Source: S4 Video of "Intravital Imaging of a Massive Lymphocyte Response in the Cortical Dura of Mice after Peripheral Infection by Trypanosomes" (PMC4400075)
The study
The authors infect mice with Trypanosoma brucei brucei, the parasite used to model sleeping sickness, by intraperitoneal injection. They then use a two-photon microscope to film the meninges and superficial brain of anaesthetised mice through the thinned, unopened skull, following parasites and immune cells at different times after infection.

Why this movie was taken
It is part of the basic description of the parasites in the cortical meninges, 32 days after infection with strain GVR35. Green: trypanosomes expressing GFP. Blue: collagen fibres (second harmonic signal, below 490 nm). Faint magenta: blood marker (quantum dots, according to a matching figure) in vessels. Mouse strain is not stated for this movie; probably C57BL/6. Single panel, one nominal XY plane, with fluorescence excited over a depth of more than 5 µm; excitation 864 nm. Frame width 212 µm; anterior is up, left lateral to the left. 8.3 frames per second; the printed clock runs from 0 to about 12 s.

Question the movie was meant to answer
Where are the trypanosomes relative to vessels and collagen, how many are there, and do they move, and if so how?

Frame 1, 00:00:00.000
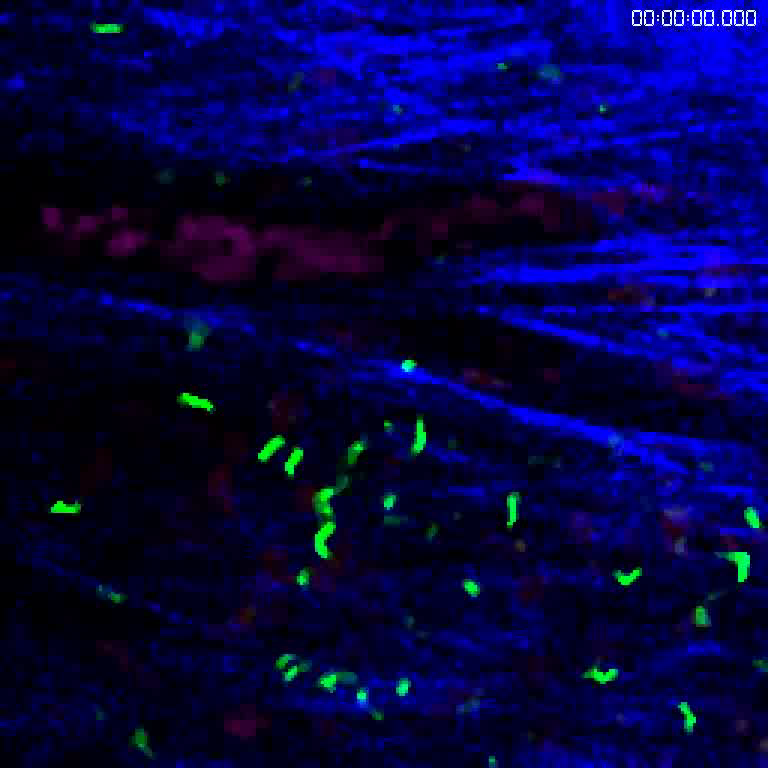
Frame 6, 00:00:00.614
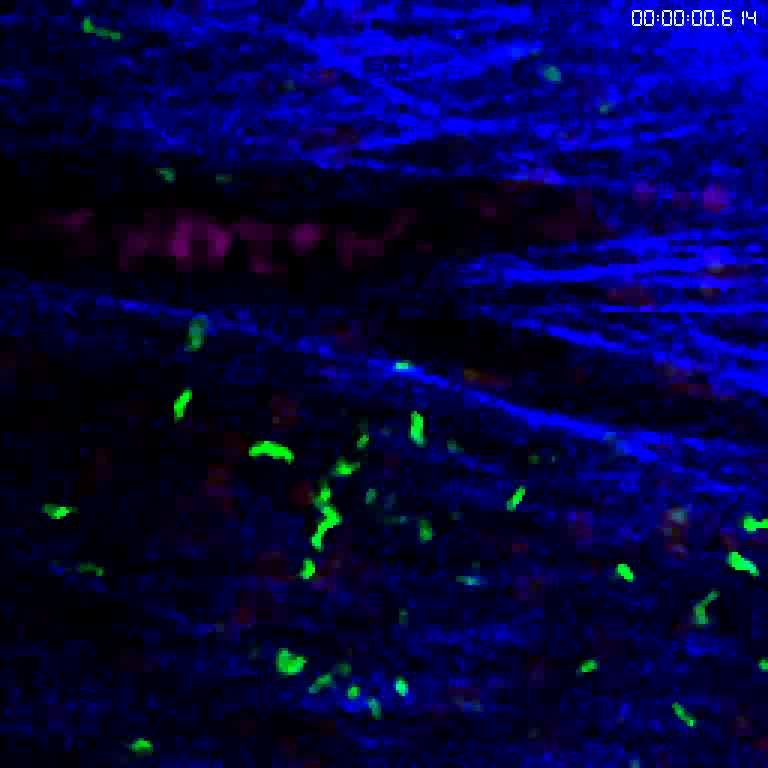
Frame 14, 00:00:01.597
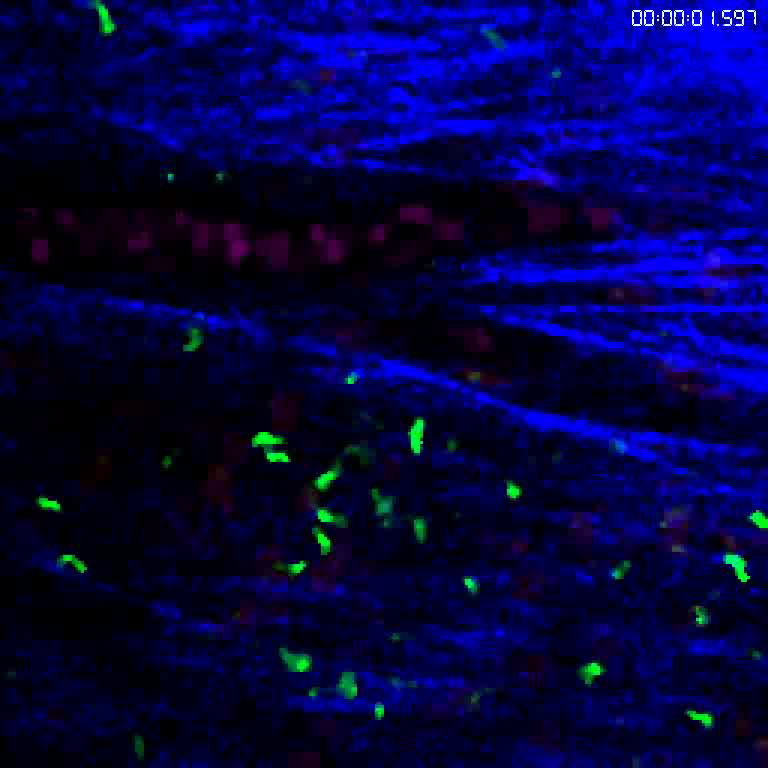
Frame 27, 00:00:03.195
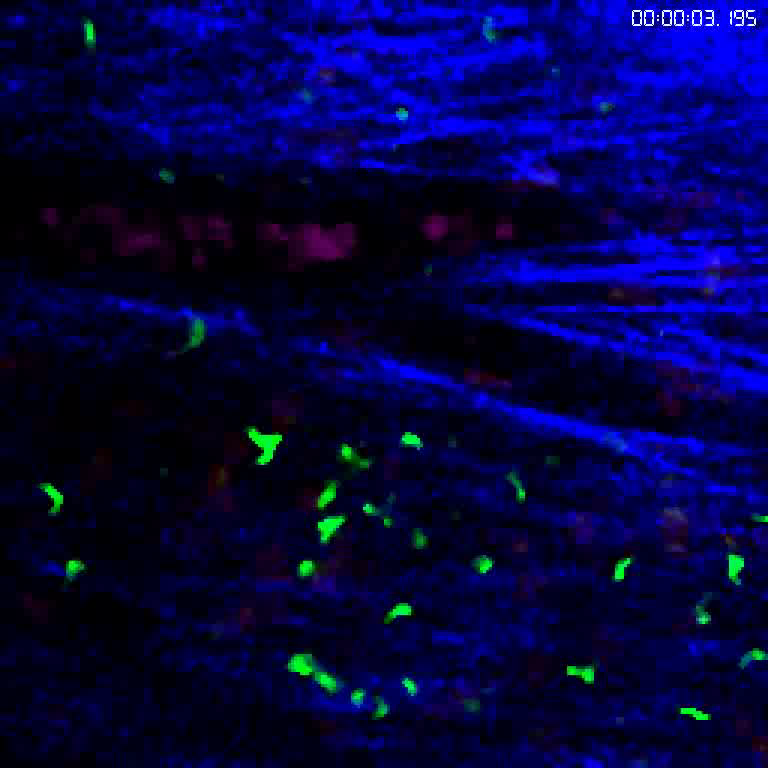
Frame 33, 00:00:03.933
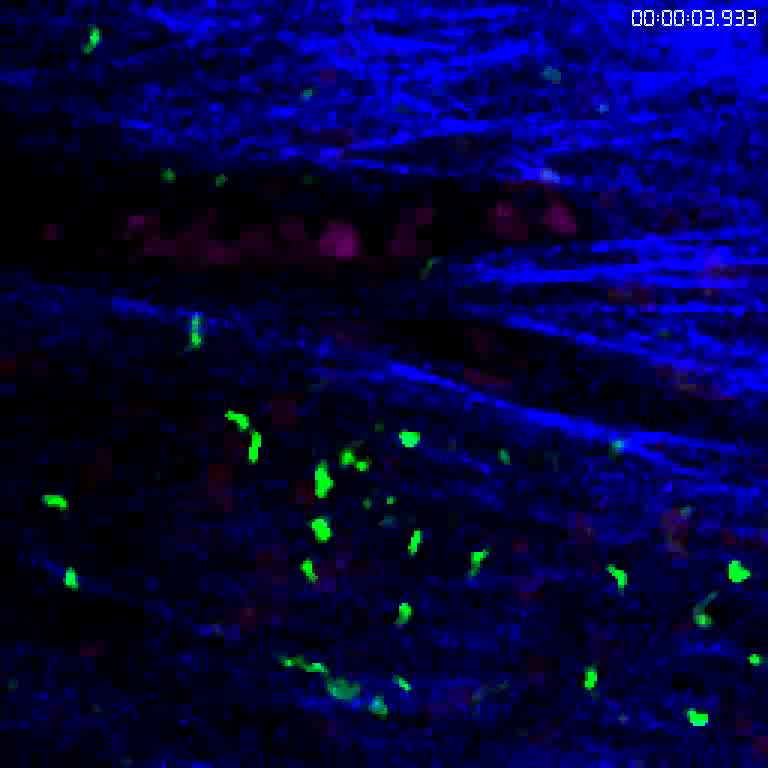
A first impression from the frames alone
A solitary trypanosome pivots about one small site for the whole 12 s, with no crowd around it. Seen: a bright profile is near the same point in nearly every sheet frame. It lies parallel to the vessel at frames 1 and 9, oblique or perpendicular around frames 20-31 and 68-79, and bent or compact in between, with its centre wandering only a few µm. Known: free bloodstream forms in culture can cover many µm in a second, though some tumble. Inference: crowding cannot explain confinement here because neighbours are at least about 15 µm away, and the collagen signal is low. That leaves a tether at the flagellar tip or body, a pocket in matrix invisible to SHG (fine collagen, basement membrane, host cell surfaces), or intrinsic tumbling. This is the cleanest cell for separating those causes.

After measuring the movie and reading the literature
Lone parasite wriggles and turns in place
One sleeping-sickness parasite in the mouse dura bends and turns for 12 seconds without its centre leaving a patch about 7 micrometres wide, a kind of confinement the authors already report, and nothing in the movie shows that it is pinned at one point.

What cannot be tested here comes first: why this parasite stays. Host cells and fine matrix carry no label, and a single plane at 8 frames per second cannot show a flagellar tip.

The behaviour itself is real, in one cell of one movie. Near the left edge, behind the vessel, a bright trypanosome can be followed through 99 of 99 frames with steps never above 2.3 µm. It bends, balls up, straightens and swings between parallel and perpendicular to the vessel. Its centre stays within 6.7 µm. A random walk with the same step lengths usually spreads over 12 µm (p = 0.009); a stricter comparison keeping one-second blocks of its movement weakens this to p of about 0.03. The tissue does not drift and no frames repeat. Other fluorescent parasites are typically 23 µm away and nearby collagen signal is low.

'Pivots about one small site' goes too far. The best fixed pixel is covered in 79% of frames, no better than shuffled outlines. Pinning the cell's own outlines at one end in simulation keeps that end within 0.4-0.95 µm of the anchor; the real value is 2.6 µm. A tether at a visible end is unlikely; an unseen tip remains possible. Some other cells do favour a fixed site: 4 of 7 exceed the shuffled level, and one almost immobile cell keeps one pixel covered throughout.

'Crowding cannot explain confinement' holds only for parasites in this plane. The authors describe the late dura as densely packed with T cells and CD11c+ cells, and their 11-day movie shows T cells around trypanosomes. A space walled by unlabelled host cells or matrix is my preferred reading for this cell, about 55%, inferred rather than seen. Against it, 4 of 7 cells tested in this field do not differ from undirected movement, so tumbling or weakness is a serious rival.

The cell is not special: 3 of 15 long tracks have excursions of 6.7 µm or less. No other movie gave a usable measurement. The paper already says dural trypanosomes stay within small localities, citing this movie, and that excursions shrink to about 11 µm late in infection. Its Figure 11B appears to be this field turned by a quarter, with a compact track where this cell should be. Restricted movement in mouse dermis and anchoring in zebrafish are also published. What is left as new is small: an orientation record and evidence against a visible-end tether, in one cell.

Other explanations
(1) Intrinsic tumbling or debilitation without walls, about 30%. For: 4 of 7 cells fit a random walk; unconfined T. brucei tumbles through beat reversal (PMC3499580); the paper proposes debilitation. Against: the focal cell falls below both nulls. (2) Tether at a visible body end, about 3%. Simulated end tether of its own outlines gives end-to-anchor rms 0.4-0.95 µm; real 2.6 µm. (3) Tether by an unseen flagellar tip or out-of-plane end, about 6%; the profile is shorter than a whole slender cell (established knowledge); untestable here. (4) Mid-body hold, about 5%. For: midpoint spread 1.85 µm, against 4.0-4.4 at the ends. Against: a simulated mid-body tether covers its anchor in 99-100% of frames after 0.55 µm dilation, real 92%; shuffled-shape p = 0.16. Measurements favouring a fixed site in other cells: 4 of 7 exceed the shuffled null (p of 0.03 or less), and the near-immobile cell at (701, 616) covers one pixel in 100% of frames with end-anchor 1.01 µm against 0.90 for a simulated tether, so the test can find such a case. That cell is small-moving and its null is already 95-99%, so it does not prove attachment. (5) Tissue motion, relay or display artefact, under 1%.

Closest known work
Nearest: PMC4400075 (opened), the source: same movie, confinement reported, apparently plotted for this cell, and interpreted. What is left as new is only the orientation record and the check against an end tether, in one cell. PMC5595162 (opened): same group; dural trypanosomes move mainly within volumes about 50 µm across. PMC4956260 (opened): T. brucei in mouse dermis entangled in reticular fibres, anterior end buried in adipocytes, restricted back-and-forth movement; different tissue, mounted sheets and SEM. PMC6759355 (opened): T. carassii in zebrafish anchors by its posterior end and makes whip-like turns; different species, and visible-end anchoring is what our test argues against. PMC3499580 (opened): T. brucei in vitro tumbles by beat reversal and swims backward in dense obstacles. PMC3432051 (opened passages): motile parasites in brain parenchyma; no confinement analysis in the passages returned. PMC3116898 (abstract only): cells with little net displacement are more bent. PMC10745224 (abstract only): microfluidic traps.

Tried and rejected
Fixed-point tether of the focal cell: occupancy 0.79 within the shuffled range. Visible-end tether: rejected against simulated positive controls. Relay of several parasites: rejected, small continuous steps in 99/99 frames. Drift and duplicate frames: none. Jitter making the random-walk null too wide: checked, lag-1 step autocorrelation -0.05, block null still p about 0.03. 'Most cells in the field are confined more than a random walk': withdrawn, true of 3 of 7 tested. Unusual behaviour of this cell: rejected, 3 of 15 long tracks are as confined. S9 as early control: discarded, about 7 s per frame. Caveats: compression blocks, green saturation, end identity lost in compact frames, single plane, cell chosen by eye, possible identity swaps in whole-field tracks.

